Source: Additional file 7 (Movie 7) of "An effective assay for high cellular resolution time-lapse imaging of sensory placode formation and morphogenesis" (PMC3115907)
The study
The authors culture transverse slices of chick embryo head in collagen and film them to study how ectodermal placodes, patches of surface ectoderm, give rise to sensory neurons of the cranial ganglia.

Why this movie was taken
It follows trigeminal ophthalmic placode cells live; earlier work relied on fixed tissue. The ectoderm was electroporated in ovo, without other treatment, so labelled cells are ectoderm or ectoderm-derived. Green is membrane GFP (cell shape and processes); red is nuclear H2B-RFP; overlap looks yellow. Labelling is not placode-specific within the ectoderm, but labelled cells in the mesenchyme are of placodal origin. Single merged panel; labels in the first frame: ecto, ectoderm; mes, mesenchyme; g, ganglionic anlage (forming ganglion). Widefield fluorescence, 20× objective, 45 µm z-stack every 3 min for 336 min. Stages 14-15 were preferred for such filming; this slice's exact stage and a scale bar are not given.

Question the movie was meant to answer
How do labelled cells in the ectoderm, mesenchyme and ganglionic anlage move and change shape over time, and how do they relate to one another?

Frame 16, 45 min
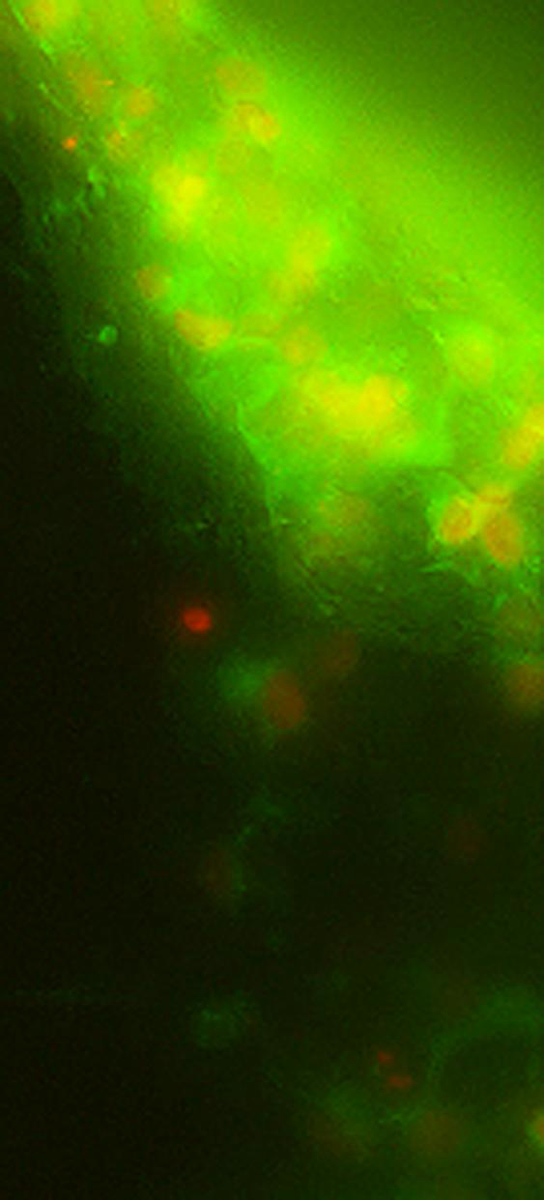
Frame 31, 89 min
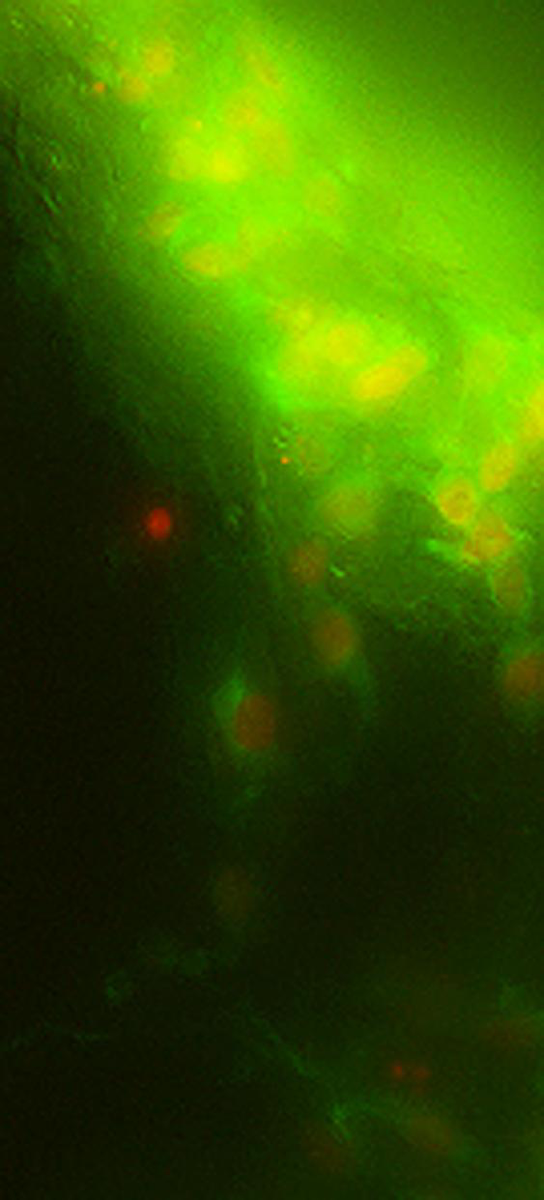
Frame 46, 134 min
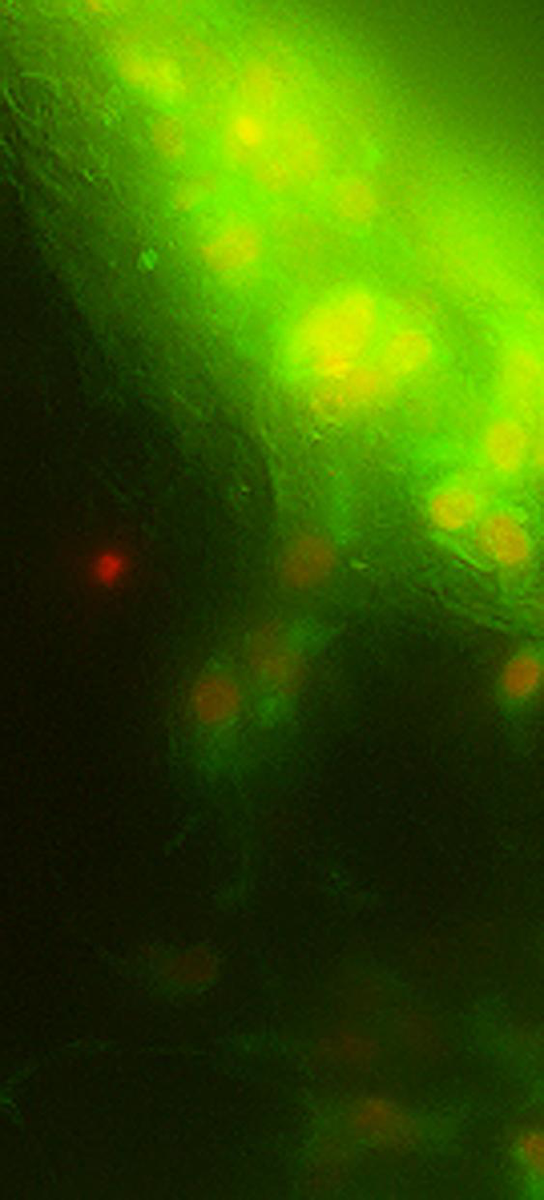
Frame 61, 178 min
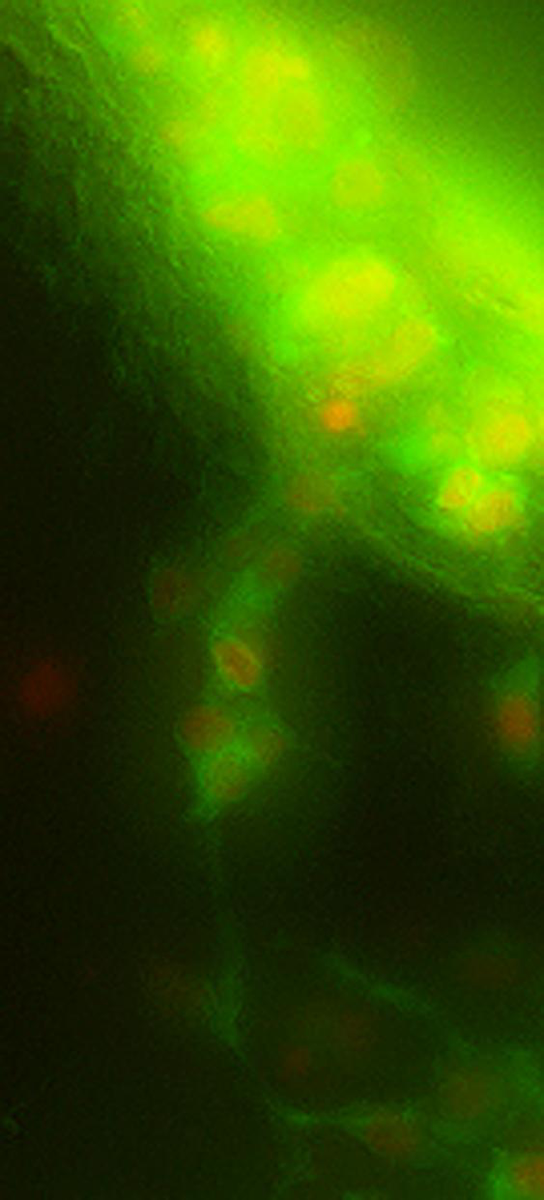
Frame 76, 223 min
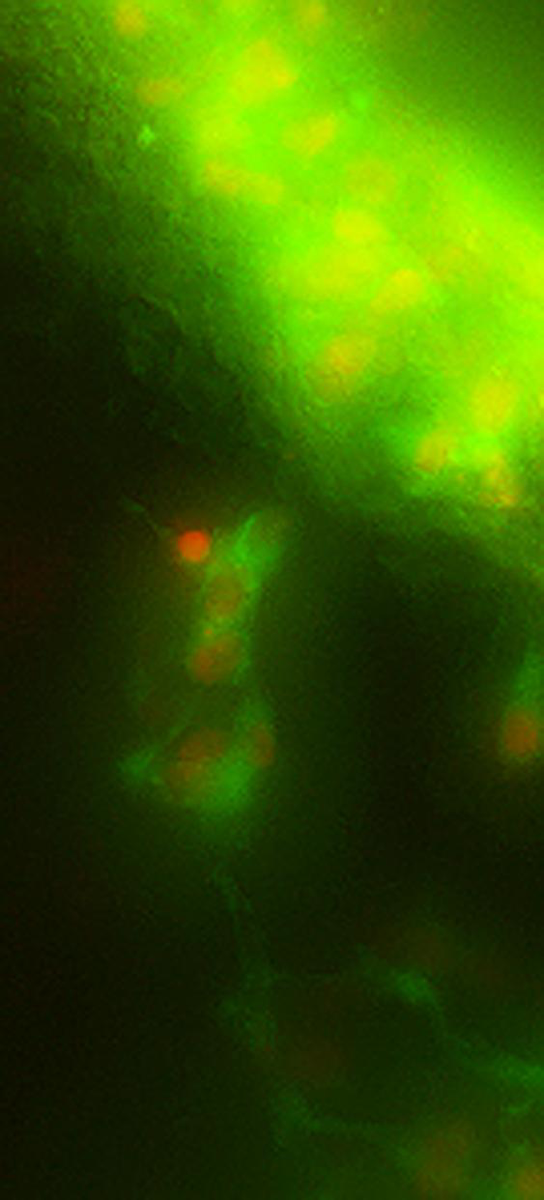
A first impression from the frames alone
An isolated compact H2B body makes a round trip: toward the ectoderm, a pause, then back into the mesenchyme. Seen: from about 27 to 65 min the body moves roughly three to four ordinary nuclear diameters toward the ectoderm. It stays near that level until about 122 min, then reverses and travels a similar or greater distance deeper and sideways by about 152-161 min, defocusing as it goes. The notes recorded only the outward leg. The ectoderm drifts in one direction throughout, so bulk tissue drift does not explain a reversal, and passive debris should not go out, wait and return. Established: dying cells condense their chromatin, and both embryonic macrophages and neural crest cells can engulf dead cells. Inference: an unlabelled phagocyte may be carrying placodal chromatin while patrolling the basal side of the placode. Alternatives are a live cell with weak membrane GFP that explores and turns back, or passive movement by local mesenchymal flow.

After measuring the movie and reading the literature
A compact nucleus goes out and comes back
In one slice of chick embryo head, one small, dense, labelled nucleus with almost no membrane label moved towards the skin layer, stayed there for about an hour and moved back; the way back was not shared by the nearby young neuron or tissue edge that could be tracked, but the movie cannot show whether it was a dead nucleus carried by an unlabelled cell or a living cell.

Tests that would settle the cause cannot be run here: no death marker, no marker for the unlabelled cells, no z-stack. What follows is one body, one round trip, one slice.

Labelled ectodermal cells in this chick head slice carry a nuclear and a membrane label. Beside the main emigration route lies a small, dense red body with almost no membrane signal. It comes into focus at about 18 min, moves towards the ectoderm mainly between 30 and 53 min, stays near that level until about 125 min, then leaves and sinks out of focus by about 150 min. The legs span 3.4 and 4.2 ordinary nuclear diameters.

Is it carried by drifting tissue? The nearest ingressed nucleus moves only 44 and 26 px while the body moves 167 and 207 px, and their steps are not positively correlated. On the return, a basal-edge punctum stays put and edge texture creeps the opposite way, so visible tissue does not explain it. The outward leg is less clean: edge texture moved the same way by roughly 36 px, a part of the body's path. The unlabelled tissue touching the body cannot be followed at all.

What is it? It has about a quarter of the area of an ordinary nucleus but at least as much H2B signal, so it is roughly a whole condensed nucleus. It stays condensed for about two hours, too long for mitosis, and does not fragment. The registered GFP-only movie shows no ring, although faint specks lie on it in a few frames. A dead nucleus inside an unlabelled moving cell fits best, at 42%, but only just.

A living cell with little GFP is nearly as likely, 38%. Movie 6 tracks another compact bright nucleus in this slice as a delaminating placodal cell, and Movie 9 contains compact bright nuclei in a field labelled as placodal neurons. Compactness alone does not mean death.

If it is a corpse, the carrier need not be a macrophage: in chick these first appear in the yolk sac at stage 13, inside vessels, and this slice is probably stage 14-15. Motile phagocytes carrying corpses are well documented in fly embryos, so the behaviour would be a new setting for a known kind.

The paper shows the body unmarked in Figure 3A and Movie 6 and does not discuss it. No round trip was seen in sampled frames of Movies 4 and 9 (0 of 2), and the second compact body here went one way. The movement is real; patrolling, carrying and death are untested.

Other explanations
1. Living ectoderm-derived cell with a compact bright nucleus and very low membrane GFP, exploring and turning back: about 38%. For: Movie 6's green dot marks a compact bright nucleus (FWHM 31-36 px, similar peak) as a delaminating placodal cell; Movie 9 has compact bright nuclei in a field labelled placodal neurons; faint GFP specks; no fragmentation; changes shape. Against: smaller still, isolated, no process or membrane outline, moves more than N1.
2. Passive carriage by local flow or jostling of unlabelled mesenchyme: about 17%. For: adjacent cells are invisible; edge texture shifts the same way during the outward leg. Against: the return runs opposite to the edge drift; N1 does not follow; steps are persistent in y.
3. Stage drift, registration error or two bodies swapping focus: about 3%. Against: N1 and the edge do not make the return; one spot with steady flux.
Mitosis: rejected, condensed for about 2 h with no anaphase.

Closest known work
Nearest opened: PMC7612538, macrophages tracked live while carrying apoptotic corpses in Drosophila embryos, basal motility unaffected by load. Same, if the body is a corpse: a moving cell with nuclear cargo. Differs: both death and carrier are marked there; fly, no placode.
PMC4369834 (opened): chick yolk-sac-derived macrophages hold condensed and fragmented apoptotic nuclei in limb interdigits; first macrophages in yolk sac at HH13. Differs: fixed tissue, later, limb.
PMC3115907 (source, opened): placodal cell speeds, not this body.
Abstract only: PMC7446839 (Myo/Nog cells as nonprofessional phagocytes), PMC11390485 (many epithelial and mesenchymal cells digest corpses).
Recalled, not found by search: migratory neural crest eating dead cells; a lead only.
Left as new: one round trip of one compact nucleus beside a chick placode exit, cause unknown.

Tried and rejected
Stage drift: steps do not correlate positively with N1. Tissue recoil: rejected for the return only; it contributes to the outward leg. Random jitter: 0.2% by shuffling, one body, no N1 comparison. Small debris: red content about equals a nucleus. Membrane outline: none in the registered GFP movie (scale 0.96, correlation 0.997), though faint specks occur in frames 9, 11 and 43, which could be weak GFP, engulfed membrane or bleed-through. Mitosis: too long. Physical speed: not used, scale bars inconsistent. N2 was too dim and the right-edge nucleus E was only tracked from frame 30, so neither is a full control. First tracking script failed. Bright-field of this slice is not available.

